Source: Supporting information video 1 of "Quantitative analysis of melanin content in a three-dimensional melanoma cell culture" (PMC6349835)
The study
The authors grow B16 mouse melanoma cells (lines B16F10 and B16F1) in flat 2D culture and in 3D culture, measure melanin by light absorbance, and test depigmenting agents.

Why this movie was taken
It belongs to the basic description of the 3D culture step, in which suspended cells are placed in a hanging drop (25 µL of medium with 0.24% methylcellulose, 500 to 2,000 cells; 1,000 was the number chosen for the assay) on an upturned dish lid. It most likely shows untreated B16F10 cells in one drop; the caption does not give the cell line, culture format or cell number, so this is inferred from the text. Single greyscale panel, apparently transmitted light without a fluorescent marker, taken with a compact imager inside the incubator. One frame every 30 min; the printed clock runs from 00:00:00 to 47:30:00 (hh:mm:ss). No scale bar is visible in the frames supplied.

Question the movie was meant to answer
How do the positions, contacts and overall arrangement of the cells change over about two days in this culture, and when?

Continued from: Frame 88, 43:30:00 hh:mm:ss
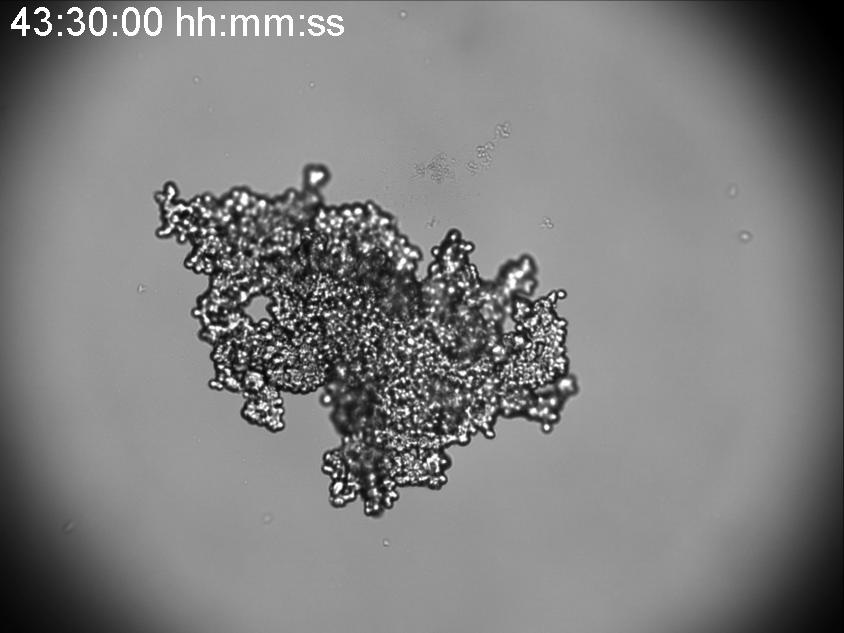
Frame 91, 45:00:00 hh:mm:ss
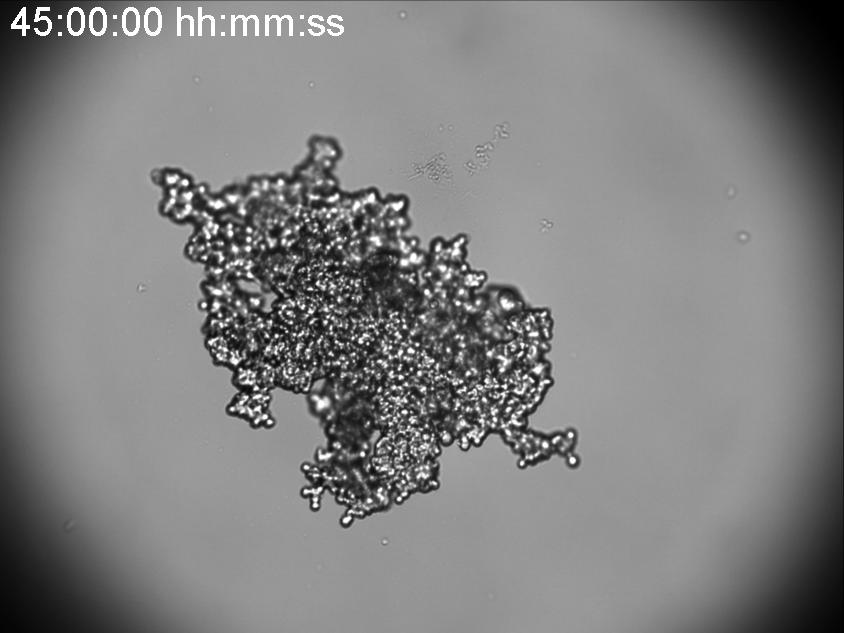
The melanoma aggregate is consolidating one flank while its edges still stretch out, so the gain in compactness is local. On the side opposite the hole, a gap between the body and a broad lobe narrows by 44:00 and closes by 44:30. The blurred arm beside it shortens into a dark clump against the margin, leaving a fuller, less indented edge at 45:00. The arm probably folded onto the body, with new cell-cell contacts and contractility holding the seam, though tilting could make them overlap.

Just below this flank, a stub extends into a thin arm by 44:00, then swings down toward the lower lobe without detaching. The hole in the other flank shrinks, with its cellular bridge intact, to a narrow slit at 45:00, so the tearing I suggested was local and largely reversible. At the lower lobe, a narrow gap appears beside the dark flap at 45:00 while short chains splay outward, so that fold has not fully fused with its neighbours.

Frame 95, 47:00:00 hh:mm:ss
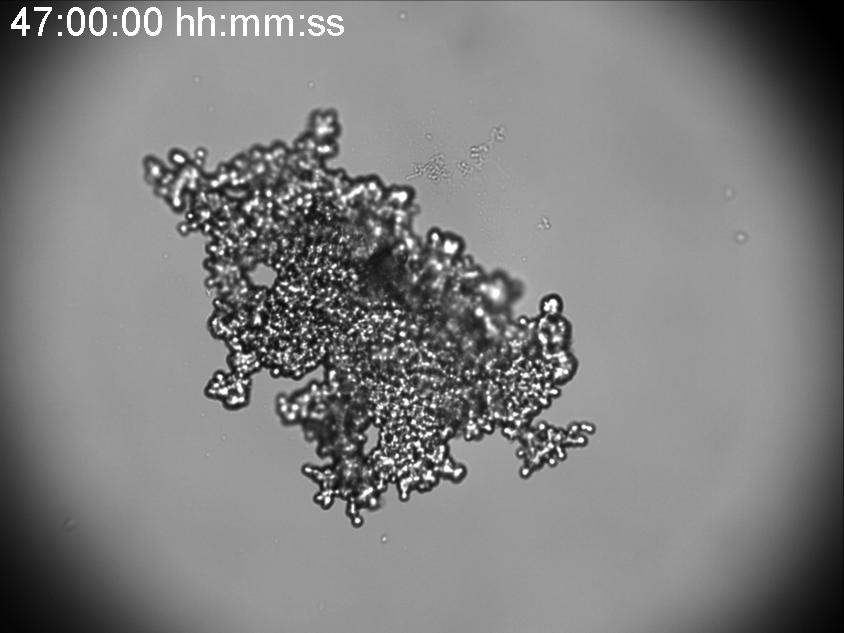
The melanoma aggregate is undoing much of its recent folding, so the flank I described as consolidating at 45:00 was not stably sealed. From 46:00 the blurred clump there stands out from the margin and a notch separates it from the neighbouring lobe, whose upper end extends as a knob of cells. At the lower lobe, the dark flap swings outward from 46:00 and by 47:00 projects into the bay as a lumpy arm, while the gap on its inner side persists. The folded layers had probably overlapped without forming strong contacts.

The slit in the opposite flank shrinks by 46:00, then reopens as a rounded hole, its outer cellular bridge still intact, consistent with fluctuating tension on adherent cells. The lower side arm keeps its length but thickens and branches, while a dark band deepens along the upper flank, probably a new crease or tilt. The footprint widens by about a tenth in two hours, partly through this unfolding and probably partly through added cells. After nearly two days the cells remain cohesive, but neither compact nor smooth-edged.

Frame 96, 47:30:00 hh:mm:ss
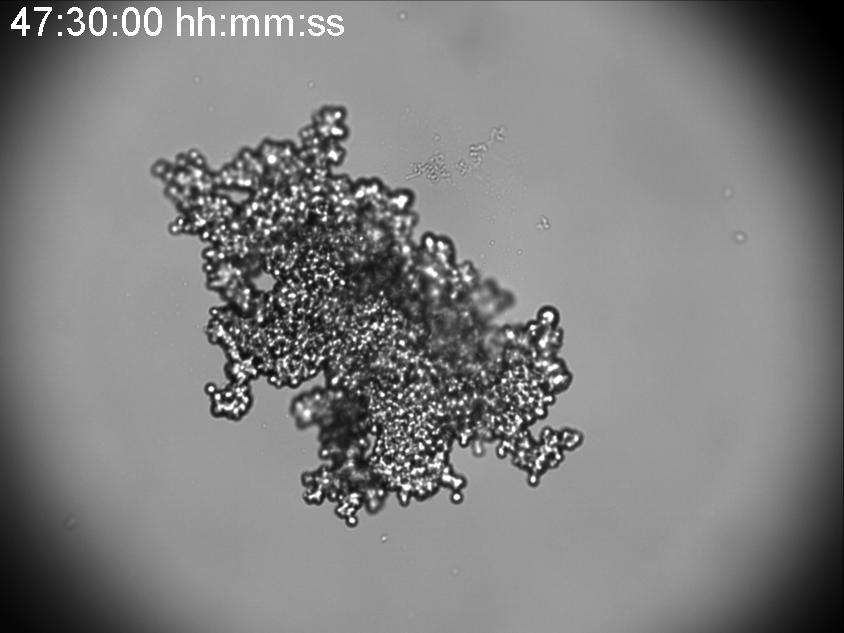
The melanoma aggregate ends the movie still folding and drawing in at its edges, with no sign of settling into a sphere. The lumpy arm in the bay pulls back slightly as its base darkens and blurs, and the gap on its inner side narrows to a slit. The flap I described as swinging outward is therefore probably tilting or folding back over its neighbours. The rounded hole in the flank shrinks behind its intact cellular bridge, while a slit gapes near the far-end arms, so contacts are still loosening in one place as they tighten in another.

Several outer arms shift slightly inward and the dark band spreads, consistent with contractility or further creasing, but the footprint changes by only about 1%, so this is not compaction. Debris stays almost still. Across the 47.5 hours, gathering was fastest within the first two hours and the group was smallest at about 09:30; since then its footprint has grown about fourfold. Cohesion held, but adhesion and tension never overcame local remodelling and probable proliferation, leaving a thick, irregular sheet with round cells at its rim.

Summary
Probably B16F10 melanoma cells in a hanging drop, these cells gather by settling onto the curved lower interface, then are probably held together by adhesion and reshaped by cortical contractility. At 00:00 they form a loose raft, mostly one cell thick. It draws in fastest during the first two hours, opens into thick cords by 04:30, and is smallest at about 09:30, at a little over a third of its starting footprint. From then on it widens again while folding, extending and retracting arms, and closing and reopening clefts and holes. It also turns repeatedly as a joined body, by about 50 degrees in half an hour near 09:00, 12:30 and, in the opposite direction, 13:30, and by about 30 degrees between 39:00 and 41:30.

The final footprint is about four times the minimum, three times that at 18:30 and one and a half times the starting raft, although the body is thicker. Division probably contributed, but I identified no mitosis. The cells stay cohesive, yet form an irregular, lobed mass with round cells at its rim instead of a smooth spheroid. Elsewhere, B16F10 cells grown alone in hanging drops were also grape-like, with poor cell-cell contact (PMC12597809).

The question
The movie answers this partly. Group arrangement is clear: gathering until about 02:00, slower contraction to 09:30, then expansion to 47:30 without rounding up. In other cell lines, aggregation, compaction and growth have been separated in the same way by projected area (PMC6361217); here growth in area begins before any sphere forms. The paper's second movie, whose conditions I could not check, follows the same course, smallest near 09:30 and irregular at 48:00. Contacts can be followed only between lobes. They persist through whole-body turning, and the bay filled by 18:30 stayed joined as a hole opened elsewhere, but other closures reverse, as when the bay closed by 37:00 reopens by 39:00, or the flank hole nearly shuts at 45:00 and reopens by 47:00. Individual positions are lost after early packing, since frames are 30 minutes apart and cells overlap. One focal plane cannot separate true contact from overlap, and no marker shows adhesion or tension.

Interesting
First, the aggregate outgrows its starting raft while becoming thicker. From 18:30 the footprint doubles about every 18 to 19 hours, close to the 17.2-hour doubling reported for B16F10 cells in flat culture (PMC3750233). Few free cells remain nearby, so proliferation seems likely, with moderate confidence; area is not cell number, and the rapid widening between 24:00 and 26:00 coincides with a focus change and probable unfolding. EdU labelling, nuclear counts and a division inhibitor would test it.

Second, holes repeatedly open behind intact cellular bridges, and the whole body turns both ways beside almost still debris. Contacts may turn over under actomyosin tension, but tilting, weight shifts and local flow remain possible, so confidence is low to moderate. Blebbistatin, cadherin blockade, tracer beads and three-dimensional imaging at intervals of a few minutes would separate these.

Third, a large, smooth-outlined body in the dangling group, seen from 36:30 to beyond 41:00, is about twice as wide as the cells of the starting raft. It could be a swollen or polyploid cell, or a tightly compacted cluster; confidence in any of these is low. Membrane and nuclear dyes with a viability stain would tell.

